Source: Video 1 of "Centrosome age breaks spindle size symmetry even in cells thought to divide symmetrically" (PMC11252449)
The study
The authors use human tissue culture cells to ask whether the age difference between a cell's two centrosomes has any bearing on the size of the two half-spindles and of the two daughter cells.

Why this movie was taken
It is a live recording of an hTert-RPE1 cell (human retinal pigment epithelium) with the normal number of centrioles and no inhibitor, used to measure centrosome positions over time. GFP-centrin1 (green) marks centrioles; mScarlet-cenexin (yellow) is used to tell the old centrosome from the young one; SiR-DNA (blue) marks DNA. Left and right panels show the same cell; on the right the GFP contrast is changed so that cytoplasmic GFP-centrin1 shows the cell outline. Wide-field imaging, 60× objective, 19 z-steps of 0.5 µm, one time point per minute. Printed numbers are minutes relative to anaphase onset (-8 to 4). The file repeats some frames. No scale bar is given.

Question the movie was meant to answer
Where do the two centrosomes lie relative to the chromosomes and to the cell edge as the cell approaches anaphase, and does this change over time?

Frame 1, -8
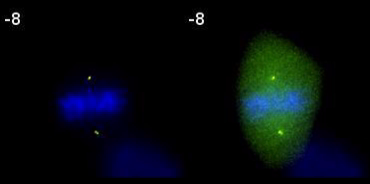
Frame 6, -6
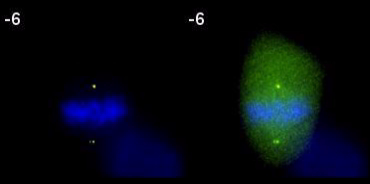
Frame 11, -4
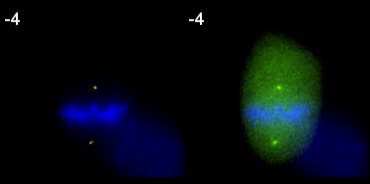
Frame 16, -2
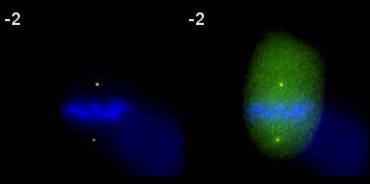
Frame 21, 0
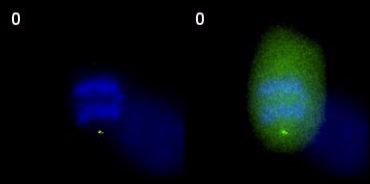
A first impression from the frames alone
The lower cell end retracts toward a nearly stationary pole, so cell shape change adds to the spindle offset. The notes attribute the offset mainly to the early spindle shift. Read across the sheets, two processes appear. From -8 to -7 the spindle moves. From -7 to -2 both poles barely move in the image and the upper pole-to-edge gap stays nearly constant, while the lower cell edge withdraws by roughly a seventh of a spindle length. The fall in the lower gap, and so the rise in imbalance from about twofold to nearly threefold, then comes mainly from cortex movement. The dim tapered lower end also becomes blunter, which fits late rounding or loss of adhesion there. Local retraction would make the side that becomes the smaller daughter without any new pull on the spindle. The readings are by eye from projected outlines.

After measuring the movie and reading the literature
Cell tip draws in after the spindle shifts
In the one dividing human cell filmed here, a thin tip of the cell draws in beside the spindle in the minutes before the chromosomes separate, but most of the unequal share of the cell on the two sides was already there after an earlier one-minute shift of the spindle.

The limits come first. This is one cell, with no other movie, no membrane or adhesion marker and no fixed mark, so no cause can be tested and nothing is claimed beyond this cell.

The first reader said that, after an early spindle shift, the lower end withdraws toward a nearly fixed pole, adds to the imbalance and could make the smaller daughter. The withdrawal is seen. From -7 to -2 min the lower outline moves up 7.3 px, 0.13 of a spindle length; the lower gap falls from 27.0 to 18.4 px and the gap ratio rises from 1.89 to 2.89. The dim tip becomes blunt: its edge narrows from 17.6 to 10.5 px.

Three measurements narrow this. The retreat appears at four of five brightness cut-offs; at the brightest the edge first moves outward and then returns. About half of the shift is shared by the upper end. And the division between edge and pole depends on how the cell's own movement is removed: the edge share at -2 is roughly 45% to 80% across five registrations.

Does the shape change make the small side? Mostly not, as far as a projected image can tell. Between -8 and -7 the spindle moves 7-8 px with both ends still. The area share below the spindle centre goes 0.423, 0.355, 0.338 (-8, -7, -2) and the GFP share 0.407, 0.319, 0.321; the first minute holds 79-96% of the area change at four of four cut-offs and all of the GFP change. Changing only the outline from -7 to -2 lowers the area share in 5 of 20 registered tests and the GFP share in 0 of 20. Against this, without registration it lowers the area share in 4 of 4, and the region behind the lower pole does lose 21% of its area and 11% of its GFP. The lower daughter ends with a larger share, 0.41 of area, so anaphase partly undoes the offset.

Late rounding or loss of attachment of a thin tip fits best but is inferred. A neighbour's nucleus advances alongside; the near side bulges toward it, against a push, while drag is untested.

The paper plots cortex-centrosome distance for 28 live cells at -1 min only and shows this cell without its outline. In review the authors cite known spindle rocking. Off-centre spindles were measured against both cell edges by Tan 2015. What remains is a small caution about single-time distances, from one cell.

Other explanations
1. Edge retraction truly helps make the smaller daughter: about 15%. FOR: the image-frame swap and the shrinking region behind the pole. AGAINST: 15 of 20 registered area swaps and 20 of 20 GFP swaps show no fall; the lower daughter ends at 0.41 of area and 0.38 of GFP, above its -2 share, so the offset is partly undone in anaphase. 
2. Apparent retreat from fading, or local focus or tilt change of the thin edge: about 10%. FOR: no net retreat at the brightest cut-off. AGAINST: mean cell signal rises 72 to 78 and most edge widths hold. Needs the z-stack; cannot be run. 
3. Whole-cell or stage movement as the full account: about 5%. It explains about half of the raw shift, but the ends move unequally, 7.3 against 3.9 px. No fixed mark to test drift. 
4. Neighbour dragging or crowding the cell: about 5% as main cause. Its nucleus front moves about 40 px up (145 to 105, -7 to -1). AGAINST pushing: the near lower-right side bulges toward it. Drag untested.

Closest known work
Nearest: PMC4536468 (Tan 2015, opened), HeLa: spindle centre often off the cell centre at anaphase onset, measured from both cortexes, and not the origin of unequal division in their conditions. Same: off-centre spindle judged against two cell edges. Different: no separation of edge from pole movement. PMC11252449 (source, opened): same cell, distances at -1 min only. PMC4910015 (opened): HeLa edge retraction by angle during rounding, linked to spindle orientation, earlier in mitosis. PMC7521479 (opened): rounding shape and spindle orientation. PMC8349555 (opened): mobile metaphase spindles go with unequal mouse stem-cell divisions. PMC7423972 (opened): review of rounding and adhesion loss. PMC6599018 (opened): no matching passage. Left as new: only the minute-by-minute record, in 1 cell, that a thin tip still draws in late in metaphase and changes the pole-to-edge gap.

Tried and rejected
Single cut-off (replaced by five levels; the brightest shows no net retreat). Duplicate frames as noise (they carry none). One registration only (first report; five now used, and the edge/pole split proved frame-dependent). Whole-row share estimate (0.362 to 0.359; one row is about 0.01, so too coarse; replaced by sub-row values). Signal below a fixed row as proof that cytoplasm stays (dropped: behind the moving pole it falls 11%). Neighbour nucleus as a drift mark (moves far more than the cell). Old/young by red/green ratio (upper mostly 0.89-0.95, lower 0.72-0.87, nearly equal at -1): not used. Spindle tilt: pole distance steady at 54-56 px to -2. Positive control: the same tracking sees the 7-8 px spindle jump and anaphase elongation. Not possible here: membrane marker, z-stack, substrate mark, second cell.

